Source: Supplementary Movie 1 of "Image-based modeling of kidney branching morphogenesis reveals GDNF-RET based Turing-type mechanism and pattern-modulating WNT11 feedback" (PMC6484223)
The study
The authors film embryonic mouse kidneys growing in culture, extract the outline of the ureteric bud epithelium (the epithelial tree of the developing kidney) from the images, measure how that outline moves, and compare the measured growth with computer models of growth-factor signalling.

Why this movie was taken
It is the wild-type reference recording, from which epithelial outlines and growth are measured; mutant kidneys are filmed separately. Kidneys were dissected at embryonic day 11.5 and cultured on a Transwell filter. The greyscale signal is fluorescence; the wild-type kidney shown in the matching figure carries Hoxb7/myrVenus, which labels the ureteric bud epithelium (bright). The surrounding mesenchyme is not specifically labelled and its outline was not available from the images. Single panel, 42 frames. The paper says imaging was once per hour; no clock is printed, so the interval between the frames of this file is not confirmed. Scale bar (top left) 200 µm.

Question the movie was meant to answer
How does the shape of the ureteric bud epithelium change over time in culture, and where along its border does it move outward, inward or stay still?

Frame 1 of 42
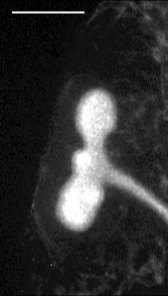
The ureteric bud has already branched once and stands at about the T-stage expected at E11.5. Hoxb7/myrVenus marks its epithelium: a narrow stalk, the future ureter, leads out toward the nephric duct side and joins two swollen tips, the ampullae, each roughly 110 µm across. A smaller third lobe bulges from the junction on the side away from the stalk, probably an extra bud, though a fold seen end-on could look similar. The tips outshine the stalk, which may reflect thicker epithelium in the light path as much as stronger reporter expression.

The faint haze and rim around the tree are probably the unlabelled metanephric mesenchyme and the kidney's edge. From other work, this mesenchyme secretes GDNF, which activates Ret and its co-receptor GFRα1 on tip cells and raises Wnt11, which in turn sustains GDNF (PMC3787747). Ret acts mainly by making cells move to and stay at the tips; tip cells also divide faster than trunk cells, but Ret's own effect on division appears small and secondary (PMC4760680). None of these molecules is visible here.

The recording tests where this epithelial border advances, retreats or stays put. A single frame shows no movement, but the rounded ampullae, without clefts or flattened ends, suggest that the next branching round has barely begun; only a faint shoulder stands on the lower one's ureter-facing flank.

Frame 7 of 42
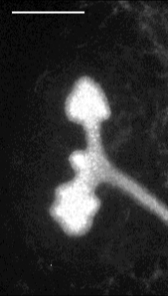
Both ampullae have begun a new branching round, as growth that was even around each tip breaks into separate outgrowths. In the upper one, a corner emerges first on the ureter-facing flank, then the opposite shoulder squares off while the distal end advances about 35 µm and narrows, giving an arrowhead with three possible new tips. The whole upper branch also swings away from the ureter: its outer border moves out by about 30 µm while its ureter-facing flank recedes by about 15 µm, so part of that advance is passive. The lower ampulla gains several lobes separated by shallow indentations, while its far end advances less.

Behind the upper tip, the neck lengthens and thins from about 60 to 40 µm, so its flanks move inward as the tip moves out. Cell rearrangement along the new stalk probably contributes, but cells are not resolved. Proliferation and Ret-guided movement of cells into the new corners could both produce the lobes; tissue flattening on the filter may also contribute, since the kidney's faint rim spreads outward and fades.

The third lobe grows little but separates more clearly from the trunk, which strengthens the extra-bud reading. The ureter stalk keeps nearly the same course but already thickens by about a quarter.

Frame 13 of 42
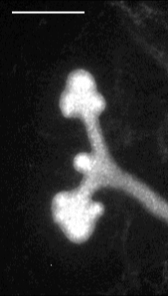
Both ampullae are settling into a three-part pattern, consistent with a trifurcation, which made up 29% of branch events in wild-type kidneys over the first day of culture in other work (PMC3219680). In the upper ampulla, clefts deepen between the distal lobe and two flanking lobes, confirming the three prospective tips suggested earlier. The distal lobe advances roughly 20 µm while the neck lengthens.

The lower ampulla sorts its lobes. The ureter-facing one becomes a discrete bud, and the far end advances about 20 µm. The shoulder opposite sharpens mainly because the epithelium beside the neck draws back by nearly 20 µm, and the small bump on the outer flank flattens, its border retreating slightly. Not every early lobe becomes a tip, then. Competition for GDNF-Ret signalling could select the winners, though lobes shifting out of the projection plane could also look like this. The neck here now narrows too, catching up with the upper side.

The third lobe rounds up and pinches at its base but barely grows, perhaps because it receives less growth signal; its outer end moves inward by about 15 µm as the trunk beside it shifts toward the ureter. The ureter stalk thickens without advancing a tip; lumen widening, proliferation or flattening could explain that.

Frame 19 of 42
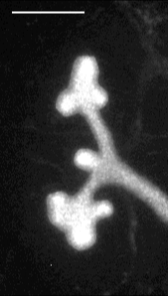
The three-part pattern in each ampulla is now resolving into separate branches, as the tips advance while the epithelium between them holds still or retreats. The upper distal lobe extends steadily by nearly 40 µm and its flanks draw in, turning a broad dome into a finger. Its side lobes sharpen but move out only slightly, so growth favours the distal tip. Elongation with narrowing suggests directed cell rearrangement alongside proliferation, though cells are not resolved. The lobe's end has just flattened, possibly an early sign of another split.

In the lower ampulla, the ureter-facing bud extends about 25 µm on a narrowing neck. A notch cuts in between the distal lobe and the outer shoulder, which broadens with a blunt edge.

The third lobe, previously almost static, now elongates late in the interval. Its outer end stays in place while the trunk shifts toward the ureter side, so this could be stretching as well as growth; border displacement there need not mean local growth.

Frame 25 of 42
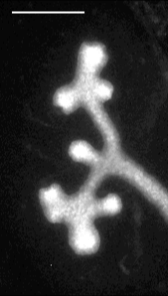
The daughter tips are becoming new ampullae while the epithelium behind them turns into stalk. The upper distal lobe, a finger before, now ends in a swollen, blunt head on a narrower shaft, having lengthened by roughly 20-25 µm relative to its side lobes. The lower distal lobe and the ureter-facing bud also swell at their ends as their bases narrow. The former ampulla centres dim toward stalk brightness while the tips stay bright, probably because the tissue thins, though lower reporter expression is possible.

The next branching round is starting unevenly. The outer shoulder of the lower ampulla advances about 20 µm and its blunt edge resolves into two corners, with a small notch late at the upper one. The upper lobe facing away from the ureter turns angular.

The third lobe's outer end now advances about 15-20 µm and a neck forms behind it, so trunk displacement alone no longer explains its elongation: it is growing as a branch, probably with its own tip signalling.

The ureter stalk sweeps sideways toward the upper branch by about 15 µm. Its two edges move together, one outward and one inward, with little change in width, so this border movement is displacement of a duct rather than growth of its wall.

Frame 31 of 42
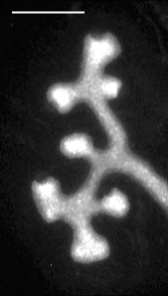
The second-generation tips are now starting to split, so the cycle of swelling, flattening and forking repeats on each branch. The lower distal ampulla widens by about 20 µm into a flat-ended fan while its neck narrows to roughly 55 µm, giving it two opposed shoulders. The upper distal tip advances about 25 µm and broadens unevenly: its ureter-facing flank bulges steadily and a notch becomes clear across its end late on. GDNF-Ret signalling concentrated at the corners could drive this pattern, with growth lagging between them.

Smaller tips follow. The ureter-facing lobe of the upper branch squares off into two corners, and its lower counterpart swells and turns angular. On the lower outer shoulder, the notched upper end advances while the opposite corner moves less, so sister tips grow unequally.

The third lobe gains about 20 µm and its neck thins. The upper trunk shifts toward the ureter side, so part of the outward movement there is passive; the upper outer lobe advances against that shift, so its lengthening is real. The ureter stalk meanwhile moves another 15 µm or so toward the upper trunk, so the angle between the two ducts is closing.

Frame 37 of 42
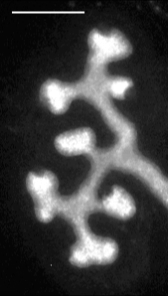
Nearly every tip in the tree is now forking, though each is at a different stage. The lower distal ampulla goes furthest: it spreads by about 30 µm across its stalk, the neck thins further, and its reporter signal begins to resolve into two bright ends, supporting the earlier reading of two opposed shoulders. The upper distal ampulla pushes its ureter-facing flank out by about 30 µm, part of it carried by the trunk, so its fork becomes lopsided. On the lower outer shoulder, a waist tightens between sister tips, while the upper one keeps advancing and the lower barely moves. The lower ureter-facing lobe advances about 20 µm and raises a second corner. The upper ureter-facing lobe draws out two horns around a deepening hollow, as if growth at the corners outpaces the border between them. Local Ret activity could explain this.

The upper outer lobe advances about 20 µm and becomes broad-ended. The third lobe lengthens across its neck, and its trunk-side corner swells, so it may be forking too.

The upper trunk bends more sharply near the ureter junction as it shifts about 20 µm toward the ureter side, probably buckling as it elongates, although spreading tissue could pull it. The trunk also thickens at the bend, from about 50 to 60 µm, so the border there moves by displacement and by local widening together.

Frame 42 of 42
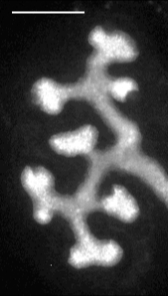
The forks begun earlier are becoming paired buds, as corners grow out and the epithelium between or behind them draws in. In the upper distal ampulla, a small rounded knob separates from a larger ureter-facing lobe that advances roughly 15-20 µm, while the flank beneath the knob retreats. The lower distal ampulla also widens mainly toward the ureter side, so sister tips remain unequal.

On the lower outer shoulder, the waist tightens around a compact bud that scarcely advances, while its larger sister moves out and notches again. The upper outer lobe gains about 20 µm over a lengthening, dim neck. The lower ureter-facing lobe keeps its two unequal corners, with a notch between them. The third lobe stretches in two directions, supporting a fork. The upper ureter-facing horns advance about 10-15 µm while the trunk behind them moves only a few µm, so most of this is their own growth.

The upper trunk has almost stopped shifting, yet it keeps swelling at the bend, where its reporter signal also rises; overlapping tissue or a new side bud could explain this.

Across the movie, outward movement concentrates at tips, while clefts hold still and most new necks narrow; the bend and the ureter stalk, which widen and move sideways, are exceptions. This fits tip-focused GDNF-Ret signalling, but outline motion alone cannot separate proliferation, cell rearrangement and tissue flattening.

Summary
The ureteric bud builds the collecting-duct tree by turning each swollen tip into several tips and leaving narrower stalks behind. From other work, mesenchymal GDNF activates Ret in tip cells and Wnt11 feeds back to sustain GDNF (PMC3787747), and Ret acts mainly by moving cells to the tips (PMC4760680); none of these molecules is visible here.

At frame 1, Hoxb7/myrVenus shows a T-stage bud with two ampullae and a small third lobe. By frame 7 the ampullae become lobed, and by frame 13 each has three main lobes. Through frames 19-25 these become separate branches, while the former ampulla centres narrow and dim into stalk. The third lobe, nearly static at first, elongates from about frame 19. By frame 31 second-generation tips flatten, widen or notch, and by frame 42 several are paired, unequal buds. Two rounds of branching therefore began, the second unfinished. If frames are hourly, which is unconfirmed, the first took about a day and the whole movie spans about 41 hours.

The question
The movie answers this partly. The border moves outward mainly at tips: the upper distal end advances about 170 µm and the lower about 100 µm between frames 1 and 42. It stays nearly still or draws inward at clefts, between sister tips and along new necks (frames 13, 25, 31). Within a forking tip, corners generally advance faster than the border between them (frames 31, 42).

Some displacement is passive. The upper branch first swings away from the ureter (frames 1-7). From about frame 13 to 37 the ureter stalk sweeps roughly 50 µm toward the upper branch, its edges moving together, while the upper trunk shifts toward the ureter and bends, carrying branches with it. The stalk also widens, so part of its border does move outward without a tip. A flat projection hides depth, and the outline cannot show whether proliferation, cell rearrangement or flattening moves it.

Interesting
1. Neighbouring branches approach without touching: the gap between the third lobe and the lower outer branch falls from about 80 µm at frame 25 to about 55 µm at frame 42. In other work, approaching tips stop about 30 µm apart and BMP7 mediates the avoidance (PMC4448276). Here the gap is still wider and closing, so repulsion is untested; intervening mesenchyme could keep them apart too. Longer imaging with and without BMP blockade would test it.

2. The ureter stalk thickens by about half near the junction and roughly twofold farther out, mostly by frame 19 and again at the end. The upper trunk instead thins to about 35-40 µm by frame 13, then partly rewidens near its bend. Older duct may widen its lumen, proliferate or flatten on the filter, or a thicker stretch may slide into view. I am confident of the widening, not its cause. Cross-sections, EdU labelling and culture without flattening would separate these.

3. The upper trunk bends sharply near the ureter junction and, between frames 31 and 42, swells there from about 50 to 65-70 µm and brightens while the trunk above it dims. Swelling continues after the shift almost stops, so bending alone explains it poorly; tissue overlap or a starting lateral bud are possible. The change is clear, its cause is not. Longer three-dimensional imaging with a Ret or Wnt11 tip reporter would distinguish them; cutting the trunk would test for compression.

